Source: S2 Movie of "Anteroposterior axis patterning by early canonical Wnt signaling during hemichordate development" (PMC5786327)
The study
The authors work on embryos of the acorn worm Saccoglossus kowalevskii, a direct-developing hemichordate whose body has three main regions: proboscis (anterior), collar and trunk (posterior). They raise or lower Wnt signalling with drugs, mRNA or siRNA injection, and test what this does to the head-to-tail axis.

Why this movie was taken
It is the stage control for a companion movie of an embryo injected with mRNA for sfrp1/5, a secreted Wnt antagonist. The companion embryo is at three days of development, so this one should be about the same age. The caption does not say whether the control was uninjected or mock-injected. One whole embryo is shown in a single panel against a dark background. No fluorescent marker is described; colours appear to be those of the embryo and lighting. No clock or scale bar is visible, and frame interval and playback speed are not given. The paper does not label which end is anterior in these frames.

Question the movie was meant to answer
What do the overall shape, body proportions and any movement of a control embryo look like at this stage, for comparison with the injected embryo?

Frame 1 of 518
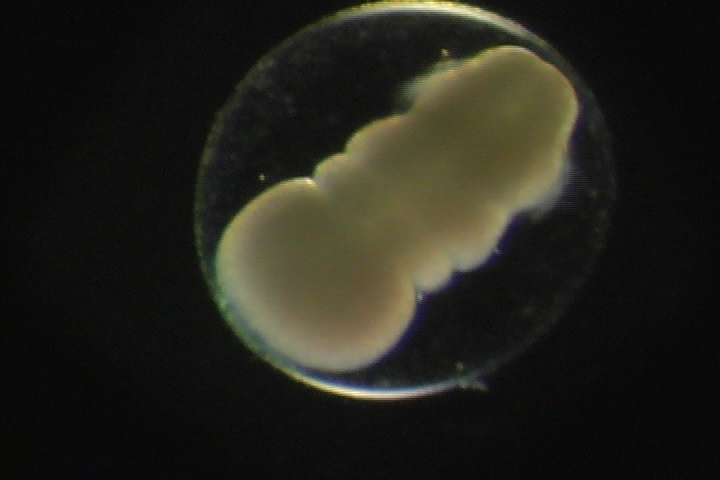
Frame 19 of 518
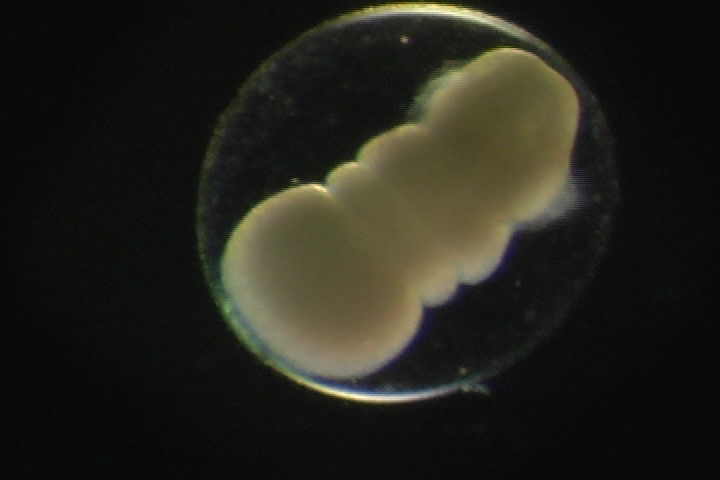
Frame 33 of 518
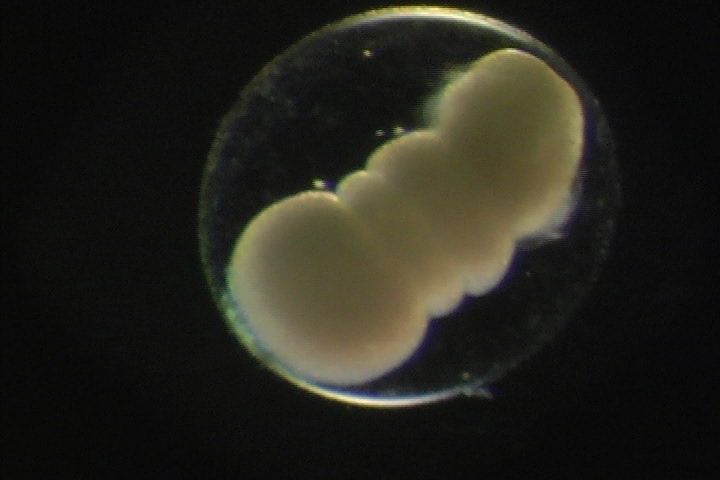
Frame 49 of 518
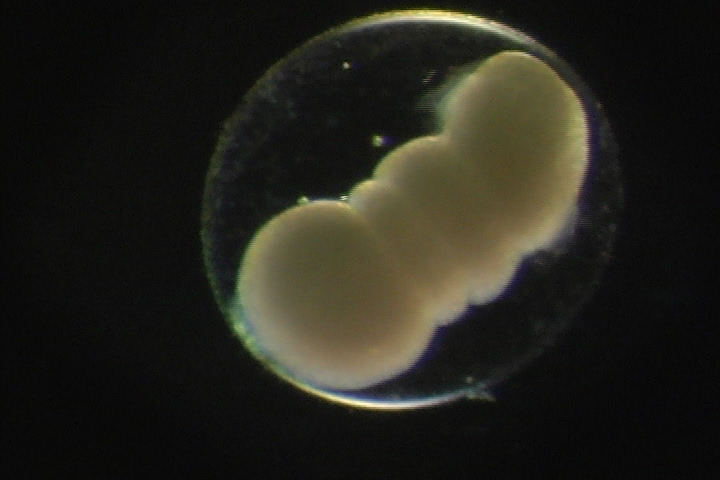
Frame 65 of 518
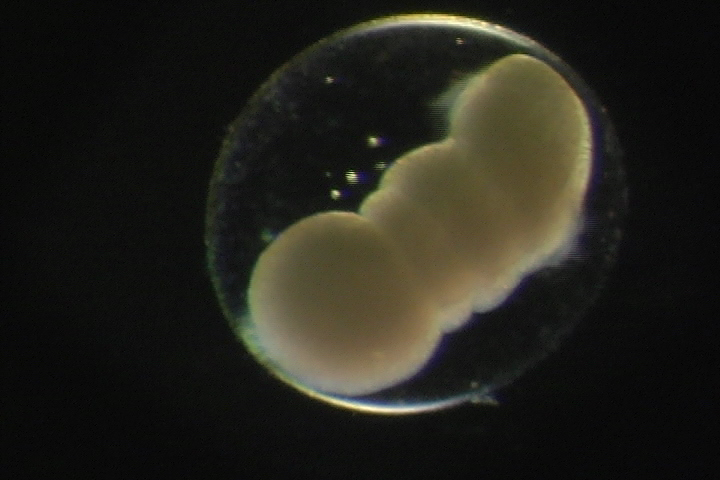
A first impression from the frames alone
The two halves of the bow cycle are unequal, so a flat rigid bend turning at constant speed does not fully explain the posture. Seen: the body is nearly straight around frame 1, straight again near 140, and straight next near 443. One bow therefore lasts about 140 frames and the opposite bow about 300, and the second is stronger. Geometry: a rigid body with a bend in one plane, turning steadily about a fixed axis, should show two equal half-cycles. Seen: the proboscis has a sharp rim overlapping the collar near frames 104-192, as if tipped toward the viewer. About half a turn later (near 370) the trunk is still clearly bowed, not straight. Inference: the bend may be three-dimensional (proboscis and post-telotroch trunk bent in different planes), the roll may be uneven, the axis may be tilted, or muscle tone may change the bend during the turn. The notes and summary treat the roll of a bent body as sufficient and do not address this asymmetry.

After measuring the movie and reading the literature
Bent embryo rolls unevenly inside its envelope
In one movie of one bent acorn-worm embryo turning once inside its egg envelope, the body looks bowed one way for about twice as long as the other mainly because it rolls about three times faster through one part of the turn, and not because its shape changes; why the roll is uneven is untested.

What could not be tested comes first. There is one control embryo and one full turn; no clock, second view, relaxant or tilted dish. The companion movie is an injected embryo that makes less than a turn. The cause of the uneven roll is therefore open.

What is seen: the embryo rolls about its long axis and its outline bows to one side, then the other. The first reader's timing is right. The midline is straight at about frames 137 and 448 and the view repeats after about 456 frames, so the bows last about 145 and 310 frames, with peaks of 18.8 and 23.6 degrees.

The reader offered four explanations; uneven roll is the one supported. Surface texture tracked on proboscis, collar and trunk (3 of 4 regions; the tail tip failed) moves about three times faster near frame 85 than near frames 290-345. The code recovers known rates on a synthetic cylinder. Totals fell short of 360 degrees and were normalised, and single regions differ by up to about 20% between repeats. In measured roll, the bows cover nearly equal angles; one cosine explains 96% of the bend, against 67% for steady roll. Steady roll with a strongly tilted axis predicts a peak ratio of 2.24, but 1.26 is seen. A small offset remains.

Two checks support this. A rate law fitted to silhouettes alone gives a 2.9-fold modulation whose course correlates 0.97 with the texture rate. In 55 of 57 frames, the silhouette half a measured roll away is a better mirror image than the one half a period away. Shape one turn later is the same (IoU 0.98, 6 of 6). A 3D bend alone cannot make unequal halves under steady roll.

Playback is not fully excluded. Several free particles move as fast or faster while the roll is slow, but pooled particle speeds fall after frame 290, where few free particles and one long slow track dominate.

Cause: the rate follows the body's sideways displacement in the envelope (correlation 0.955, phases 3 degrees apart), as an off-centre weight predicts. But the envelope's own shift lags by over 35 degrees, and area near the rim also tracks the rate (-0.70), though that rim fit was poor. Gravity is favoured over contact only slightly.

The bend itself is ordinary: relaxed kink-stage embryos and fixed controls in Figs 7 and 10 show it. The paper passages, figures and supplement opening read do not mention rolling. The result is a modest warning against reading posture from single frames.

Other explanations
(1) Non-planar rigid bend at constant roll: excluded as sole cause by geometry, since a steady roll about an in-plane axis gives a zero-mean sinusoid for any rigid midline. Under 2%. The first reader offered this among four options.
(2) Tilted axis with skewed bend plane at constant roll: predicts peak ratio 2.24, observed 1.26, and contradicts the measured rate. As sole cause about 3%; as the small added offset, likely.
(3) Muscle tone changing the bend: IoU 0.98 one turn apart and mirror IoU 0.922 leave little room; a change of a few degrees locked to roll phase is not excluded. As main cause about 2%.
(4) Uneven playback: evidence is mixed. Single free tracks run at about 1.3-2.1 px/frame in fast-roll frames 53-124 and about 2.1-3.5 in most tracks at 230-361, against this rival. But pooled medians of moving particles are 1.80 (frames 58-115) and 2.00 (232-289), then 0.99 (290-347), 0.46 (348-405) and 0.59 (406-463), which alone would look like slowing; a long slow track (frames 172-512, median 0.54) is in those pools and few free particles remain. Cilia spectra gave no clock. About 3%.
For the cause only: (5) contact or friction with the oval envelope, about 35%; rim-near area correlates -0.70 with rate, but the fitted rim was poor (negative gaps in the rows printed, some false radii; minimum gap correlates only 0.17), so the test does not decide. (6) Ciliary beat locked to phase, about 15%. Remainder unknown.

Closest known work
Nearest opened: PMC4081662, S. kowalevskii development, with early (about 56 h) and late (about 96 h) kink stages, a ventral trunk kink and a telotroch, in embryos relaxed before fixation. Same: the static bend, as anatomy and not muscle tone. Differs: no hit for roll, spinning, turning, locomot or movement. Left as new: only the uneven roll rate of one embryo, measured here.
PMC8933315 (opened): theory of gravity torque on bottom-heavy swimmers. Same: one candidate mechanism. Differs: simulated free swimmers, no embryo or envelope.
PMC11942300 (not opened, abstract only): Lymnaea embryo locomotor activity. Differs: another phylum, no roll phase in the abstract.
Nine searches found nothing on roll rate against orientation in an encapsulated embryo; open titles and abstracts only, so older work may exist.

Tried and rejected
Mask threshold 100 (mask breaks up); tail-tip flow (negative rates); rate-model fit in a check with free offset (did not converge, R2 0.13; with proper scaling in a check, 4 of 4 starts agreed); cilia flicker as a clock (uninformative); block flow on S1 (low correlations, shifts often at the search limit); pooled particle speeds as a clock (mixed with slow tracks); envelope contact test (rim fit poor, undecided).

